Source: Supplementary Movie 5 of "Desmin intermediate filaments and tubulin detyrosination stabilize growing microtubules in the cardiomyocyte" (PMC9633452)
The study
The authors isolate adult rat ventricular cardiomyocytes, deplete the intermediate filament protein desmin or change tubulin tyrosination using adenoviruses, and test what this does to microtubule dynamics and cell mechanics.

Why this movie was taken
It is the control for a comparison with desmin-depleted cells (shRNA) of how microtubules behave during contraction. The control is probably a scrambled shRNA, but this is not stated for the movie. Microtubules are labelled with the microtubule-binding protein EMTB fused to three copies of GFP, expressed for 48 h and presumably the signal shown here in blue. For this assay, cells were stimulated electrically at 1 Hz, 25 V, to contract while being imaged. Single panel; printed clock from 0 to 2400 ms over 61 frames (about 40 ms per frame). Scale bar 2 µm.

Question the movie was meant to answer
What happens to the shape and arrangement of microtubules in a control cardiomyocyte as it contracts and relaxes?

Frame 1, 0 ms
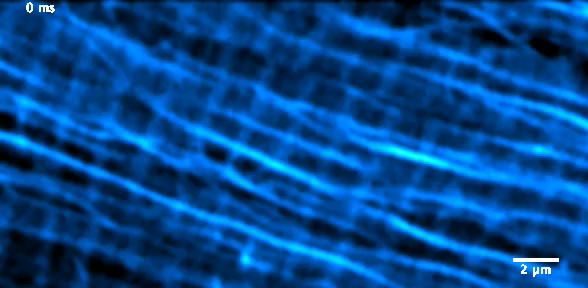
This adult ventricular cardiomyocyte is packed with myofibrils that shorten at each heartbeat, and microtubules run between them. In the frame, EMTB-3xGFP marks long microtubules or small bundles, the brighter stretches probably being several filaments side by side, that lie along the cell's long axis and span many sarcomeres. Fainter crosswise links join them into a ladder, with rungs a little under 2 µm apart, close to one sarcomere. The rungs are probably transverse microtubules near the Z-discs, and the dark compartments are probably myofibrils and mitochondria that exclude the label.

When an electrical stimulus triggers calcium release, actin and myosin shorten the sarcomeres, and microtubules in their path must slide, bend or buckle. In other work on cardiomyocytes, detyrosinated microtubules coupled to desmin at the Z-disc buckle with a wavelength set by the sarcomere, resisting shortening like springs and straightening on relaxation. This control shows how the network deforms with desmin presumably intact.

For now the cell looks relaxed: the long microtubules are straight or gently curved, without sarcomere-scale waves, and the ladder is regular. A single frame cannot prove diastole, so the coming beat must supply the comparison.

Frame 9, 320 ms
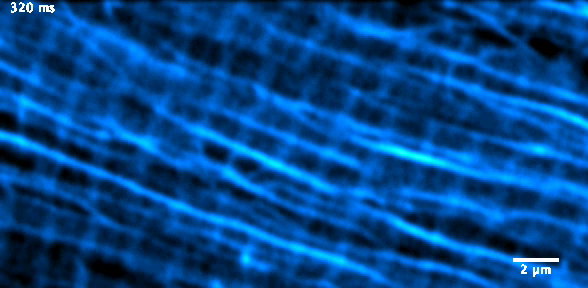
The cardiomyocyte stays mechanically quiet through these 320 ms. The long microtubules keep their gentle curves and the transverse rungs keep their spacing, with no shared shift along the cell axis and no sarcomere-scale waves. The small changes in brightness inside the compartments are no larger than frame-to-frame noise. This strengthens the earlier reading that the cell is in diastole. With calcium presumably low, few cross-bridges would be cycling, so the sarcomeres would put little compressive load on the lattice.

A rest this long fits 1 Hz pacing, because a twitch in an unloaded rat myocyte typically takes only a few hundred milliseconds of each second.

The stillness also sets a baseline. Microtubules in other cells grow by roughly 0.1–0.3 µm per second, so polymerisation could add less than about 0.1 µm here, too little to see. Any large bend appearing within a few frames should therefore be imposed by the contracting myofibrils, rather than produced by microtubule growth or loss.

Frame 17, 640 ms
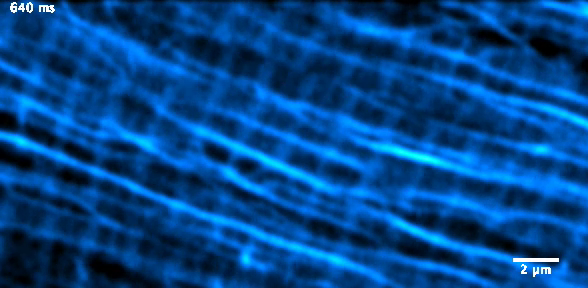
The cardiomyocyte is still resting. Through this interval the long microtubules keep the same gentle bends and crossings, and the transverse rungs hold their spacing. The faint changes in texture between them do not persist in one direction, so they are not evidence of shortening or remodelling. A twitch lasts much longer than one 40 ms frame, so a beat is unlikely to have been missed.

The retained bends suggest that these microtubules are held in place by tightly packed myofibrils and mitochondria, and probably by links at the Z-discs. Stillness alone cannot separate packing from desmin-dependent anchoring, because neither is being tested by load.

The quiet period now spans at least 640 ms. If 1 Hz pacing is running throughout and each stimulus captures the cell, the next contraction should begin before about 1000 ms. If none comes, missed capture or a later start of pacing would become more likely.

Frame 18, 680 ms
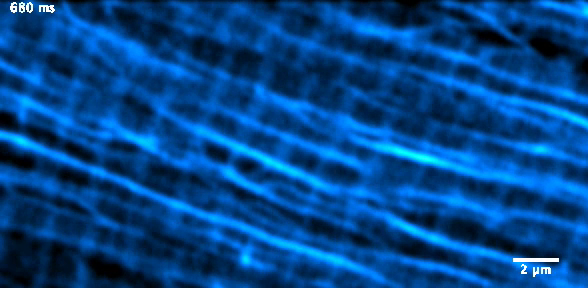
The cardiomyocyte is still at rest: over these 40 ms neither the long microtubules nor the transverse rungs move together along the cell axis, and no sarcomere-scale waves appear. The myofibrils have therefore not begun a visible shortening that would compress the lattice.

One short bundle looks slightly brighter and blunter, with a fainter stretch just beyond it, but its position and its neighbours' are unchanged. At the growth rates mentioned earlier, a microtubule tip would advance only about 4–12 nm in one frame, so elongation cannot explain the difference. Noise or a slight change in focus is more likely; local microtubule loss cannot be excluded from a single frame, but would have to persist to be believed.

Because the lattice is still in its resting shape, this frame can serve as a late reference for any bending or shortening that follows.

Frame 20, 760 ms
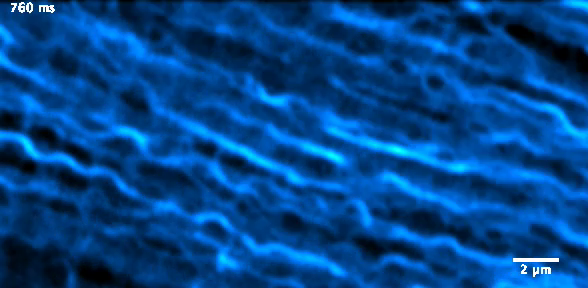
The cardiomyocyte is now contracting, and its microtubules are buckling under the load. The first kinks appear by 720 ms, mainly toward one flank, and by 760 ms several long bundles carry waves or hooks roughly 2 µm long, close to one sarcomere. Landmarks hardly slide at one end of the field but move by roughly 1.2–1.7 µm along the cell axis at the other, so the lattice has shortened by about 7–9%, rather than drifting as a whole. This is the beat that pacing predicted. The head start at one flank may only mean that each image is built up line by line, so that flank is recorded later.

Actin and myosin are probably drawing Z-discs together faster than the microtubules can slide past them. Sarcomere-scale waves fit lateral anchoring at Z-discs, presumably with desmin's help, although confinement between myofibrils could also favour short waves.

Buckling is uneven: some bright central bundles shift while staying nearly straight, perhaps because they are less firmly attached, stiffer or bending in depth. The rungs blur and some filaments look interrupted, probably by leaving the focal plane; recovery on relaxation would argue against breakage.

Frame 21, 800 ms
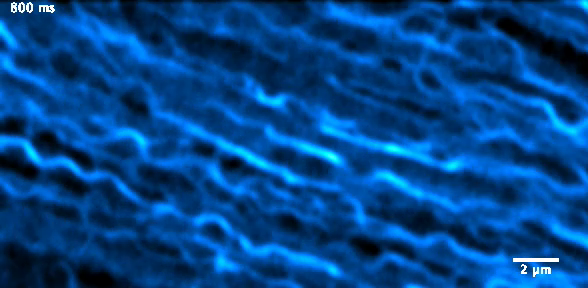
The sarcomeres are still shortening, but more slowly, so the cardiomyocyte is probably nearing peak contraction. Landmarks at the end that moved most before have advanced only about 0.3–0.5 µm further along the cell axis, less than the average of roughly 0.6–0.8 µm per frame over the previous two frames. At the opposite end, the microtubules shift slightly the other way, by 0.1–0.2 µm, so the lattice is compressed from both sides.

The buckles deepen in place: a strongly waved bundle keeps crests and troughs nearly evenly spaced, with sharper corners, while another folds into a tighter hook. Growing amplitude without a matching change in wavelength fits side anchors or packing setting the period, and added shortening going into bending. It does not separate desmin anchoring from confinement.

The bright central bundles still mostly translate and stay nearly straight. One filament that looked interrupted at a hook now appears continuous, which supports a focal-plane explanation there over breakage.

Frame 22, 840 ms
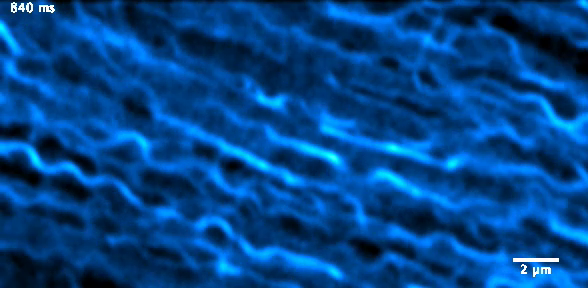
The cardiomyocyte is still shortening slightly, with no sign of relaxation. At one end of the field the waved bundle moves toward the middle by about 0.1–0.3 µm, most at its outer end, while microtubules at the opposite end move inward by a similar amount. The central bundles barely move. Convergence on a nearly stationary middle means residual compression rather than drift, probably from cross-bridges still cycling as the twitch approaches its peak.

The waved bundle keeps its crests and troughs about 2 µm apart, and its amplitude changes little, so it now mostly moves with its surroundings. That fits buckles held by side anchors or packing, which would travel with the sarcomeres.

A stationary position does not by itself explain the central bundles' straightness, because sarcomeres there could still shorten; sliding or weak coupling remain possible. Faint filaments near the waved bundle change in clarity, more likely by shifting in depth than by disassembling in 40 ms.

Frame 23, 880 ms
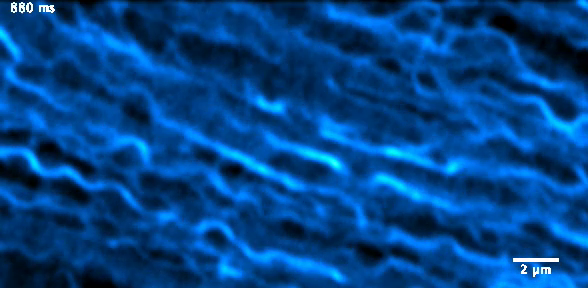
The cardiomyocyte appears to be at or near peak contraction: shortening along the cell axis has almost stopped, yet the microtubules remain buckled. Over these 40 ms, much of the lattice moves sideways instead, by roughly 0.15–0.3 µm toward the same flank, most at the end with the waved bundle and less at the opposite end. Bundles and the dark compartments beside them shift together, so this looks like the whole cell interior flexing or rotating slightly, rather than microtubules sliding between myofibrils.

The waved bundle and nearby hook keep their crests and corners. Buckles that persist without further shortening suggest that sarcomeres are still holding the compression, probably with cross-bridge cycling nearly balanced by elastic restoring forces. Relaxation is not yet convincing.

One filament near the waved bundle is now traceable farther than before. Growth could not add that length in one frame, so this favours movement into focus and supports the earlier depth explanation.

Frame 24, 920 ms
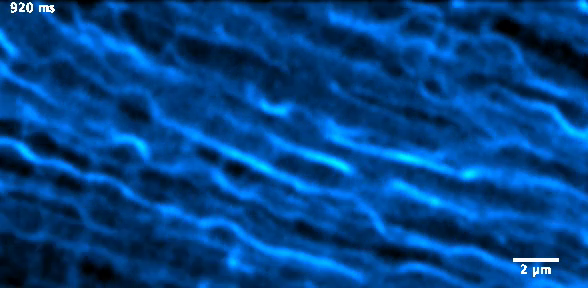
The cardiomyocyte is now relaxing, and its microtubules are beginning to unbend. Over 40 ms, landmarks in one half of the field move outward along the cell axis, by only about 0.3 µm near one flank but up to about 1.2 µm near the other, while the outer part of the waved bundle at the opposite end moves outward by about 0.3 µm. This opposite movement means that the sarcomeres are re-lengthening. Falling calcium, taken up mainly by SERCA in rat myocytes, is probably letting cross-bridges detach, so that titin and other compressed elements recoil; bent microtubules may contribute.

The flank that looks ahead in relaxation also looked ahead at the start of contraction. Line-by-line image recording would give both leads, so they are weak evidence that myofibrils there switch earlier.

The waved bundle loses about 40% of its amplitude but keeps its crests about 2 µm apart. Shallower waves at the same sites fit elastic unbending between persistent anchors or confining structures. The hook and a neighbouring arch stay curved, so recovery is incomplete.

A curved filament beside the waved bundle becomes distinct too fast for growth, probably by moving into focus.

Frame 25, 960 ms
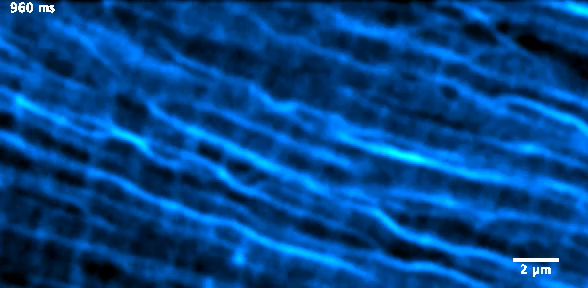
The cardiomyocyte is re-lengthening quickly, and most of its microtubules have sprung back toward their resting shape. Within 40 ms the waved bundle flattens to a gentle curve, and the hook and arch that lagged at 920 ms open into long, nearly straight runs. The loops near the opposite flank also give way to lengthwise filaments.

The crosswise rungs sharpen again between the bundles, restoring the ladder, as expected if sarcomeres are pulling back into register and into focus. Recovery in one frame is far too fast for regrowth, so the bends were mostly elastic and the apparent gaps were mainly filaments out of the focal plane, with no sign of widespread breakage.

Restoring force probably comes from titin and other compressed structures as cross-bridges detach, with microtubule recoil contributing an unknown share. One bundle keeps a shallow kink, so relaxation may be incomplete there, or this may be a resting bend. A central bundle dims but stays traceable, more likely a depth change than depolymerisation.

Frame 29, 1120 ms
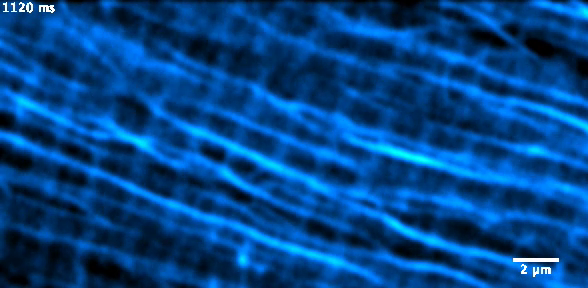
The cardiomyocyte is completing relaxation, with a fast finish followed by a slow tail. Landmarks near one flank move outward by roughly 0.3 µm by 1000 ms, then creep a further 0.1 µm or so, and across the field a small residual shortening shrinks to about 0.05 µm by 1120 ms. The microtubules unbend over the same period: a shallow arch near that flank flattens progressively, and the kinks left in several bundles soften into gentle curves. The shallow kink noted at 960 ms was therefore probably in part incomplete relaxation.

Bends need not be recovering later than length. A buckle's amplitude varies roughly as the square root of the compression, so a bundle with a few percent of its shortening left still looks visibly bent. The waved bundle keeps about a quarter of its peak amplitude at 960 ms, when just under a tenth of the shortening remains, as that geometry predicts. The tail in length could reflect the last cross-bridges detaching as calcium falls, or viscous resistance. Sharper rungs and long continuous bundles again argue against lasting damage.

The visible beat lasted about 300 ms. At 1 Hz, the next should begin near 1700 ms and would show whether the same sites buckle again.

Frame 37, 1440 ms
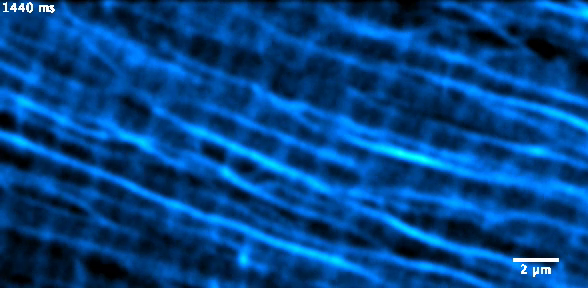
The cardiomyocyte has settled into diastole, with its microtubule lattice almost at rest. Over these 320 ms, bundle junctions and dark compartments hold their places along the cell axis to within roughly 0.1 µm, and the rungs stay regular, so little sarcomere re-lengthening remains. A few long bundles that still had soft kinks at 1120 ms, including one near the flank with the waved bundle, look slightly smoother by 1440 ms. The change is close to the frame-to-frame flicker, so it is at most the end of the slow tail.

The last few hundredths of a micrometre of re-lengthening would be enough to explain this smoothing; drag on the microtubules from crowded neighbours is not required, though it is not excluded. The broad arch near the opposite end persists, as do gentle curves elsewhere. These are therefore more likely resting shapes, set by packing or attachments, than buckles still under active load.

The long bundles remain continuous, giving no sign of delayed breakage or disassembly after the beat.

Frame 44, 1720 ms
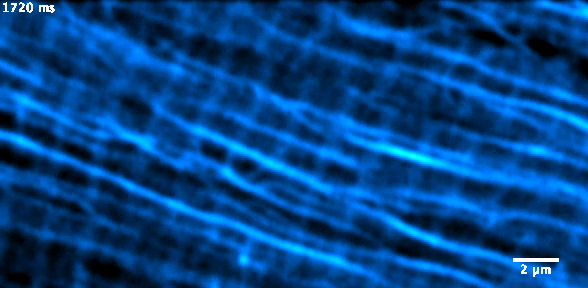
The cardiomyocyte stays in diastole through 1720 ms. The long microtubules and the dark compartments between them keep their places to within flicker, and between 1680 and 1720 ms no region moves along the cell axis by more than about 0.03 µm. The rungs remain distinct and no sarcomere-scale waves appear, so the myofibrils have not begun a visible shortening. This stability makes the gentle curves that remained after the beat more likely resting shapes than slow relaxation.

One pacing interval earlier, at 720 ms, kinks had already formed near one flank and landmarks there had moved by up to 0.6 µm. The same stretch of the lattice is still at rest now, so the second twitch is starting slightly later than exactly 1000 ms after the first. A slightly long stimulus interval, a longer delay between stimulus and shortening, or small errors in frame timing could each account for a delay of this size.

If pacing continues and captures the cell, clear axial shortening and buckling should follow within the next frame or two.

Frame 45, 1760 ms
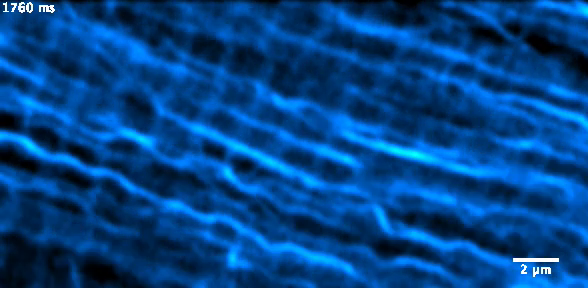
The cardiomyocyte is contracting again, and its microtubules have buckled within one frame of full rest. Landmarks near one end move inward along the cell axis, by only 0.1–0.2 µm toward one flank but 0.6–0.8 µm toward the other, while those toward the other end hardly shift, as sarcomeres shortening would require. The flank that shows more is the one that led the first beat, as line-by-line recording would produce. Kinks reappearing about 1 s after the first fit captured 1 Hz pacing, with each calcium release starting a fresh round of cross-bridge cycling.

Two long bundles that were smooth now carry waves with crests about 2 µm apart, one ending in a sharp corner. Regaining a sarcomere-scale period on a second beat suggests that the Z-disc anchors or packing that impose it survived the first, though this control cannot say which dominates. The bright central bundle again shifts, by roughly 0.2–0.3 µm, but stays nearly straight, so its resistance to buckling is repeatable and probably reflects stiffness or looser coupling. Rungs and some faint filaments blur again, consistent with movement in depth.

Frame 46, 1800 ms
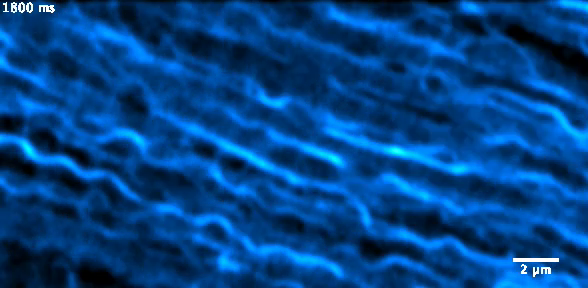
The cardiomyocyte is in the steep phase of its second twitch, with sarcomere shortening compressing the microtubule lattice further. Dark compartments at the nearly stationary end barely move in 40 ms, while bundles in the middle shift toward that end by roughly 0.5–0.8 µm and those at the far end by 0.9–1.2 µm. This graded displacement means continuing compression, presumably driven by cross-bridges cycling at high calcium.

The buckles sharpen accordingly. The waved bundle at the quieter end gains amplitude but keeps crests about 2 µm apart, a neighbouring bundle rises into a tight arch, and one near the opposite flank develops a step-like bend. Deepening at a fixed spacing repeats the first beat and again fits Z-disc anchoring or confinement setting the period.

The central bundles move nearly as far but stay straight. One now traces continuously into the hook beyond its end, so bending may concentrate where a stiff, bundled stretch gives way to a thinner, more compliant one. Its sudden continuity is more likely movement into focus than growth.

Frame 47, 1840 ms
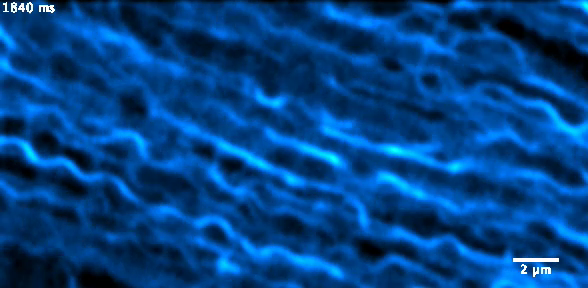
The cardiomyocyte is still shortening, but more slowly, so the second twitch is approaching its peak. Microtubules and dark compartments at the quiet end hardly move over these 40 ms. Central bundles shift toward them by only about 0.1–0.25 µm, and most structures at the far end by roughly 0.2–0.35 µm. Cross-bridge force is probably now nearly balanced by the elastic resistance of titin and other compressed structures.

The remaining compression shows up mainly as bending at the moving end. The step-like bundle there deepens into a rounded trough and gains a shallow crest about 2.5 µm along it, a nearby arch grows rounder, and a weak hump sharpens into a peak. This spacing is looser than one shortened sarcomere, so bundle stiffness or the size of the neighbouring compartment may also set the wavelength, alongside Z-disc anchoring.

At the quiet end the waved bundle keeps its crests and gains little amplitude, suggesting that local shortening is nearly complete. The central bundles again remain almost straight.

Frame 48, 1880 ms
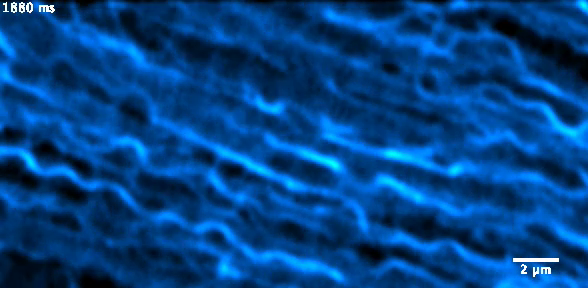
The cardiomyocyte is at its second peak contraction: axial shortening has nearly stopped, at roughly 10–11% of resting length, and the cell interior now moves sideways instead. Around the waved bundle the microtubules shift by roughly 0.25–0.35 µm across the cell axis, the central bundles by about 0.2 µm, and those at the opposite end by only about 0.1 µm. Neighbouring dark compartments move along with them, so this looks like flexing or rotation of the myofibril lattice, not microtubules sliding through it. A similar gradient appeared at 880 ms, one pacing cycle earlier, which makes random drift unlikely. Uneven force between myofibrils, or partial attachment of the cell, could cause it.

The waved bundle keeps its crests at the same spacing and its amplitude is essentially unchanged, while the step-like bend at the far end persists, so the sarcomeres are still holding compression. The first twitch reached about 12–13%, so this one is slightly weaker; cells often do not release the same amount of calcium on every beat, but calcium was not imaged. There is no sign yet of relaxation.

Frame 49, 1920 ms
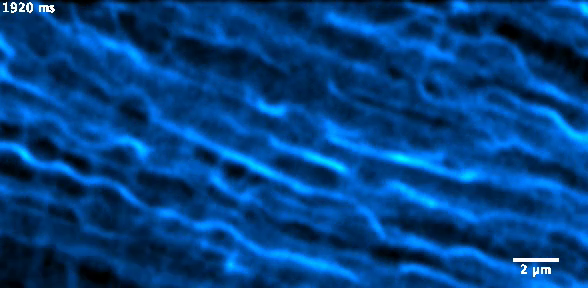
The cardiomyocyte is now relaxing from its second twitch, and its microtubules are unbending. Landmarks at the quiet end move along the cell axis by less than 0.2 µm, while central bundle ends slide outward by roughly 0.3–0.6 µm and structures near one flank, toward the far end, by up to about 0.9 µm. That gradient means sarcomeres are re-lengthening, probably as SERCA lowers calcium and titin recoils. The step comes 1 s after the same step at 920 ms. Because this twitch began about 30 ms later than that interval predicts, it is slightly shorter as well as weaker than the first.

The waved bundle becomes shallower with its crests still near the same sites, the step-like bend flattens, and a steep limb beyond a central bundle leans back toward the cell axis. Much of the bending is therefore elastic and reversible on this beat too. Some compact hooks stay curved, and compartments at the opposite flank have barely moved outward. That flank also appeared later at the onset of both twitches, so its apparent lag probably comes largely from line-by-line recording, rather than from myofibrils that release late.

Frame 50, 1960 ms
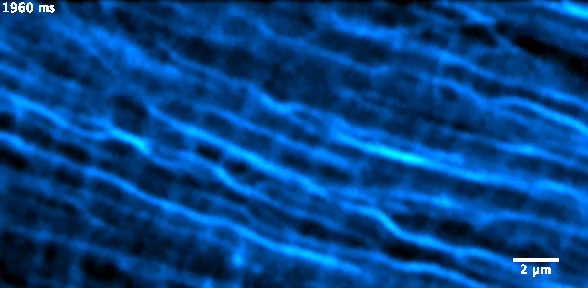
The cardiomyocyte is re-lengthening fast, and most of its microtubules have snapped back toward their resting paths within one frame. Compartments in the middle slide outward by roughly 0.4–0.8 µm and those at the far end by about 0.7–1.3 µm, most near the flank that seemed to lag at 1920 ms, while the outermost part of the quiet end moves the other way by 0.2–0.5 µm. The sarcomeres therefore lengthen away from a nearly stationary region close to the quiet end. The apparent lag at one flank is made up at once, as expected if it was mostly recording order.

The waved bundle flattens into a gentle curve, the compact hook beside it opens into a long run, and the loops near the opposite flank give way to lengthwise filaments, while the rungs sharpen again. This repeats the recovery at 960 ms, so the bending is elastic over both beats, and 40 ms is too short for regrowth. Titin recoil probably dominates, with an unknown microtubule contribution.

A steep limb beyond a central bundle moves outward but keeps its bend, so unloading is incomplete there, or this is partly its resting shape. One central bundle dims yet stays traceable, more likely from a depth change than disassembly.

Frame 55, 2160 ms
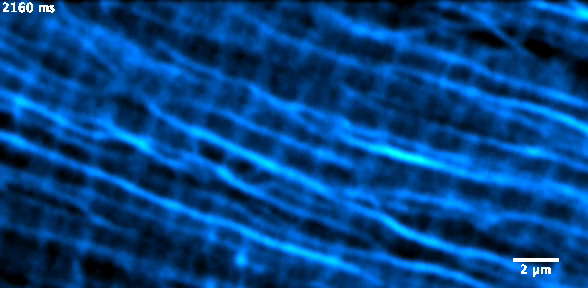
The cardiomyocyte is finishing its second relaxation, again with a fast return of length followed by a slow tail. Landmarks near the far flank move outward by about 0.2–0.3 µm by 2000 ms, then creep a further 0.1 µm or so by 2160 ms, when almost all of the sarcomere length has returned. The bundle beside them changes over the same period: its step and arch merge into a shallow curve, mostly by 2040 ms, with slight smoothing afterwards. The steep limb beyond a central bundle also softens progressively into a gentle slope, so the bend left at 1960 ms was largely incomplete unloading rather than resting shape.

Length and shape therefore recover together within what this movie resolves. A small residual shortening leaves a disproportionately visible bend, because buckle amplitude falls only as the square root of compression; no extra drag on the microtubules is needed, although slow cross-bridge detachment or viscous resistance could set the tail itself. The broad arch toward the far end persists, as it did after the first beat, supporting a resting curve. Rungs sharpen and long bundles stay continuous, so two cycles leave no visible breakage or lasting rearrangement.

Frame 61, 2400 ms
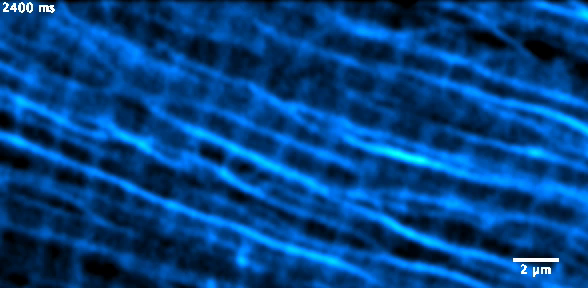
The cardiomyocyte is back in diastole, and its microtubule lattice holds still through these 240 ms. Bundle junctions, dark compartments and rungs keep their places to within flicker, so the slow straightening seen up to 2160 ms has essentially ended. With calcium presumably low, few cross-bridges would be loading the microtubules. The rungs look a little crisper at 2400 ms, but without any axial movement this is probably a change in focus or noise, not remodelling.

The broad arch and the gentle slope beyond a central bundle remain after both beats, which supports resting shapes set by packing or attachments. In this control, then, microtubules buckled at roughly sarcomere scale during two twitches and returned to nearly the same paths, with no visible breakage. That fits elastic filaments held sideways in a stable lattice. Whether desmin supplies that hold, rather than confinement, needs the depleted cells. The next beat, due near 2700 ms, falls after the recording.

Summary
In this paced cardiomyocyte, myofibrils shorten and the microtubules running between them must slide or bend. EMTB-3xGFP shows long bundles and transverse rungs about 1.9 µm apart, probably near Z-discs. The network rested almost motionless until about 680 ms. Kinks appeared by 720 ms, and shortening then compressed the lattice, deepening waves and hooks through 840 ms and reaching about 12–13% of resting length. In other work, cardiomyocytes shorten by about 13% while their microtubules buckle (cited in PMC11530518). Axial shortening almost stopped at 880 ms, while the cell interior flexed sideways. At 920 ms the sarcomeres were re-lengthening, presumably as calcium fell and titin recoiled. Most bundles straightened by 960 ms, with slower smoothing to about 1120 ms. The lattice was still at rest at 1720 ms; a second beat buckled microtubules by 1760 ms, peaked near 1880 ms at about 10–11% and was relaxing by 1920 ms, so it was slightly weaker and shorter than the first. By 2400 ms the lattice had almost regained its starting arrangement, apart from a shift of about 0.2 µm of the whole field. Recovery within tens of milliseconds is too fast for regrowth, so the bending was mainly elastic. One flank appears about 25–30 ms ahead in both contraction and relaxation, probably because each image is recorded line by line. Calcium, force and Z-discs were not imaged.

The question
The movie answers the question clearly for this cell. Many long control microtubules buckle during contraction, often with crests about 2 µm apart, then return to nearly their original paths. The paths at 0, 1120 and 2400 ms compare closely, whereas 800 and 1840 ms show the buckled state; 920–960 and 1920–1960 ms show recovery. Buckling is uneven, because some central bundles mostly translate and stay nearly straight. Rungs blur and return, and no lasting breakage is visible, although filaments leaving focus limit this judgement. In the clearest waved bundle, crests are slightly farther apart than one shortened sarcomere, about 1.7 µm. The movie does not show why the buckles have this spacing, or whether desmin sets it; that needs the depleted cells.

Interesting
1. The waved bundle, hook and arches take almost the same shapes at 800 and 1840 ms. Fixed anchors, compartment geometry or slight pre-existing bends could template them. I am confident of the repetition over two beats, but not of its cause. Many beats imaged with a Z-disc marker, with and without desmin, would test whether crests keep their place relative to Z-discs.

2. Central bundles stay straight while bending appears beyond some of their ends. Greater stiffness or looser coupling is plausible, but bending in depth or EMTB-induced bundling could mislead. My confidence is moderate. Fast volumetric imaging at lower EMTB expression, followed by staining for detyrosinated tubulin in the same cell, would help.

3. The first captured twitch is larger and lasts about 20–25 ms longer than the second. No trace of an earlier beat's slow tail is visible at the start, so pacing may have begun only with the first twitch; rest could have loaded its calcium store more fully. My confidence in the difference is moderate, with only two beats, and in the cause low. A longer train with stimulus marks and a calcium indicator would show whether twitches settle to a steady size, and whether buckle depth follows shortening.

